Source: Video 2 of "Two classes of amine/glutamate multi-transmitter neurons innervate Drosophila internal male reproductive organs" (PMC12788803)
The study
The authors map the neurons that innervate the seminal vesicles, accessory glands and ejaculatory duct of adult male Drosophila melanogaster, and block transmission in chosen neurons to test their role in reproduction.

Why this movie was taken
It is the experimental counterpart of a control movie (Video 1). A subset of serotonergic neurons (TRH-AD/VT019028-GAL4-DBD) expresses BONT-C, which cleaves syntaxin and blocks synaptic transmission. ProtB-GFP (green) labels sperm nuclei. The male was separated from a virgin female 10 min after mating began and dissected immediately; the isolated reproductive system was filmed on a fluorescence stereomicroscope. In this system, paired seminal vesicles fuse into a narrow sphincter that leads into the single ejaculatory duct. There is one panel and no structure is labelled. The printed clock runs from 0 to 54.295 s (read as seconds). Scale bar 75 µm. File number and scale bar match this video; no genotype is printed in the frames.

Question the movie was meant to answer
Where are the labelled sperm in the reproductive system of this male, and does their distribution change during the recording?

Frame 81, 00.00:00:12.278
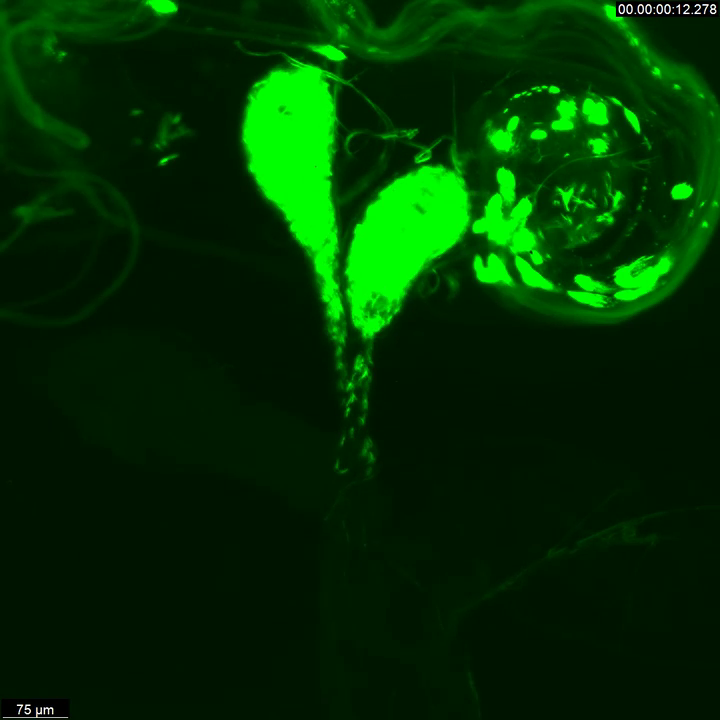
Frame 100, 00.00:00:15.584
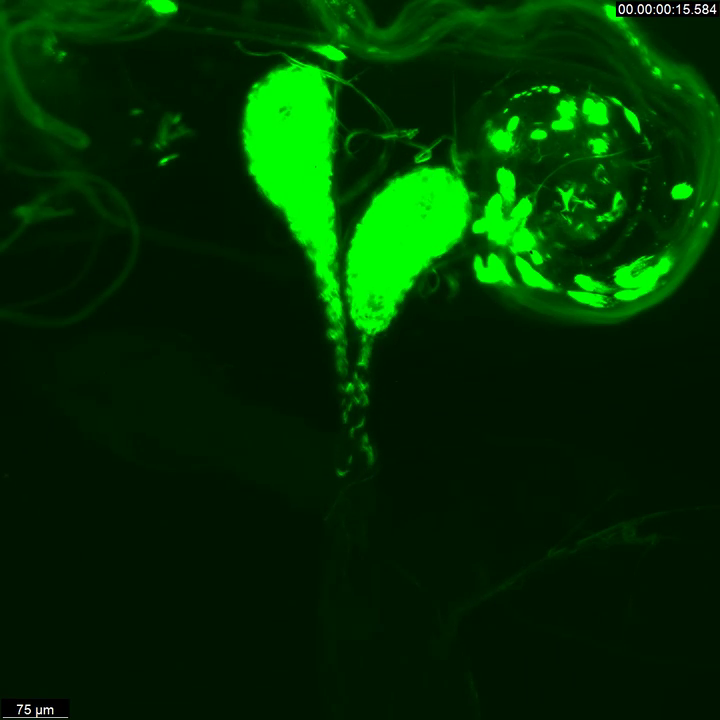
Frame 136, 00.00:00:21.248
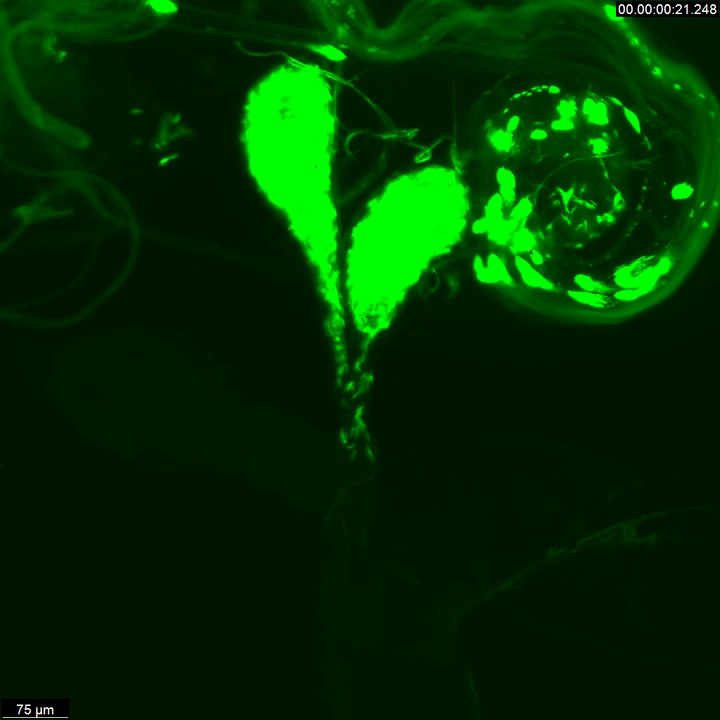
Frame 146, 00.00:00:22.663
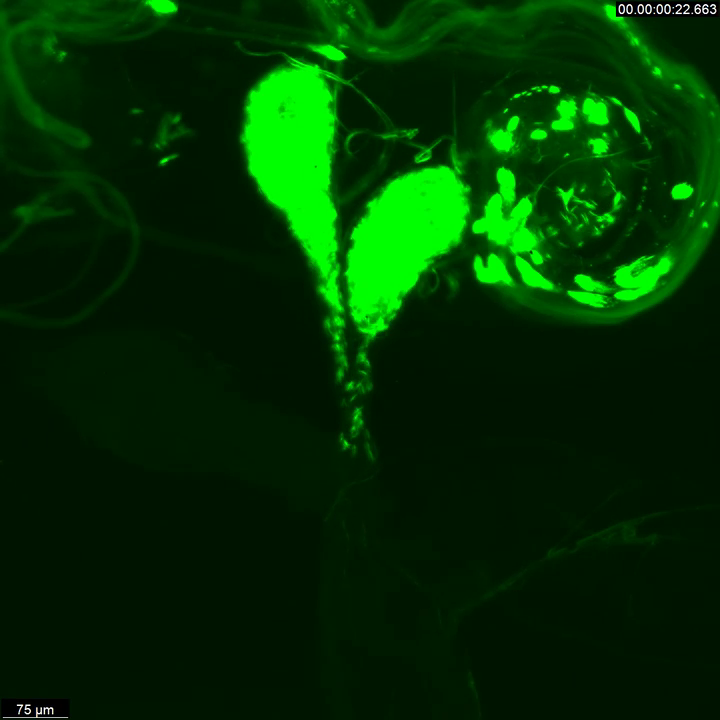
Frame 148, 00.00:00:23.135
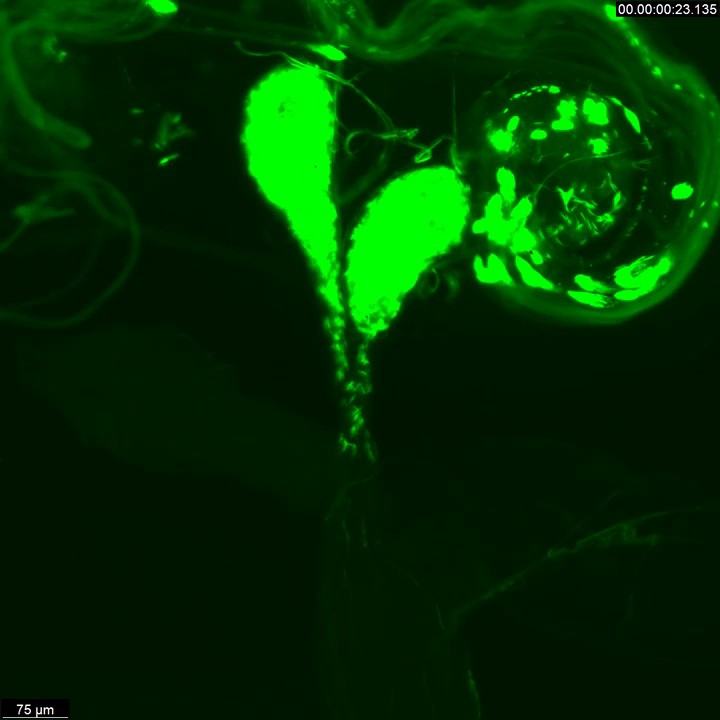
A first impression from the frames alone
Sperm repeatedly hook and reverse at nearly the same level above the duct. Seen: at three separate times (about frames 81-136, 178-202 and 280-316) leading nuclei reach the lower junction, bend into a hook or U, swing round and travel back. Inference: the recurrent location suggests a local cause, such as a closed or very narrow sphincter, a change in wall geometry, or a chemical or flow boundary, rather than random turning. A turning zone at the sphincter would localise the block that follows serotonergic silencing.

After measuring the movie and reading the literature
Sperm round one bend above the empty duct
In one dissected male fly with silenced serotonin neurons, sperm heads rounded the same narrow bend five times in 54 seconds, about 60 micrometres above the start of the ejaculatory duct, while at least one head went lower without entering the duct.

The first reader's turns are real, but they do not locate the block. In one male with silenced serotonergic neurons, heads rounded the same bend in the outlet five times, in three bouts over 54 s. Four tracked apices lie within 8 µm along the outlet and 2 µm across it. Nearby tissue hardly moved.

The tests that would decide the cause are missing. The control male's outlet cannot be resolved, and tails, wall and muscle are unlabelled. Two tests I could run are indecisive. Clustering of the turning level gives p = 0.026 against uniform depths but 0.24 against an exponential fall-off, with few and possibly dependent events. In the second bout, two heads meet at the apex; matched speeds and brightness only weakly favour passing over bouncing.

What is seen is a path. In three of five passages a head came down the left limb, rounded the apex and climbed the right limb about 16 µm away. The other two are the ambiguous meeting. 'Travelling back' along the outlet therefore need not mean that a sperm reversed its swimming. I have not shown two-way traffic.

Several measurements count against a wall at the bend. One head ran 30 µm lower, and a head, probably the same, returned; another began lower and climbed. Other U-shaped paths occur higher. The authors' duct outline, mapped onto the movie by hand, starts 57-66 µm below the bend and over 20 µm below the deepest head. Their statement that sperm stay out of the duct therefore holds here. Heads in the control duct also curve and turn, so turning is not specific to silencing.

I favour guidance along a bend made by the outlet wall, packed tails or both (inference, about 0.5). The right limb lies in mid-outlet, so wall-following alone is not enough. A leaky constriction, or simply the deep end of ordinary wandering, remains possible.

The source text and the figures I opened report retention and infer a closed sphincter, without describing turning. The nearest paper I opened, PMC10786823, reports that heads generally stop in the vesicle and move swiftly in the duct. What is left as new is modest: moving heads sharing a bend in the outlet between those regions, in one silenced male. Double-labelled sperm with labelled muscle, in several control and silenced males, would test the cause.

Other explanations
1. A closed or narrow sphincter at the bend is the turning cause (about 0.2). For: the paper infers failure to open; no head reached the drawn duct. Against: 1 head seen going about 30 µm lower, 1 already lower; the bend is 57-66 µm above the duct outline as mapped by hand. A leaky constriction is not excluded.
2. No special level, only the tail of a depth distribution in which every deep head must turn somewhere (about 0.25). For: p = 0.24; turns at other levels; turning in the control duct. Against: shared limbs as well as shared depth.
3. Chemical or flow boundary (about 0.03): untested; heads move up and down at once, against a single bulk flow.
4. Contraction, drift or codec artefact (about 0.02): against, sub-pixel to about 1 px tissue shifts and continuous motion over many exposures.

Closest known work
Nearest: PMC10786823 (opened, passages): protamine-GFP heads tracked in the male tract; control heads generally stop in the seminal vesicle while tails beat, and move swiftly in the ejaculatory duct. Same: label, organ system, regional motility. Left as new: heads moving in the sphincter outlet of a silenced male and sharing a bend.
PMC12788803 (opened): the source; retention, not turning.
PMC3098850 (opened, passages): fly sperm travel tail first in the female tract; makes two-way use of a path possible, does not show it here.
PMC4876399, PMC7299960 (abstracts only): mammalian sperm follow walls and corners; different cells and setting.

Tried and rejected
Strict barrier at the bend: rejected by 1 head going lower and 1 starting lower. Drift or contraction: too small. Two-way traffic as a firm claim: narrowed, it rests on 1 of 3 bouts and an indecisive test. Level clustering: null-dependent. Turn rates by automatic tracking, control 10 turns over 120 degrees in 4160 track-frames and silenced 5 in 960: unreliable in crowds and from different regions, so not compared. Control outlet: not resolvable. Vesicle bodies: saturated, not measured.

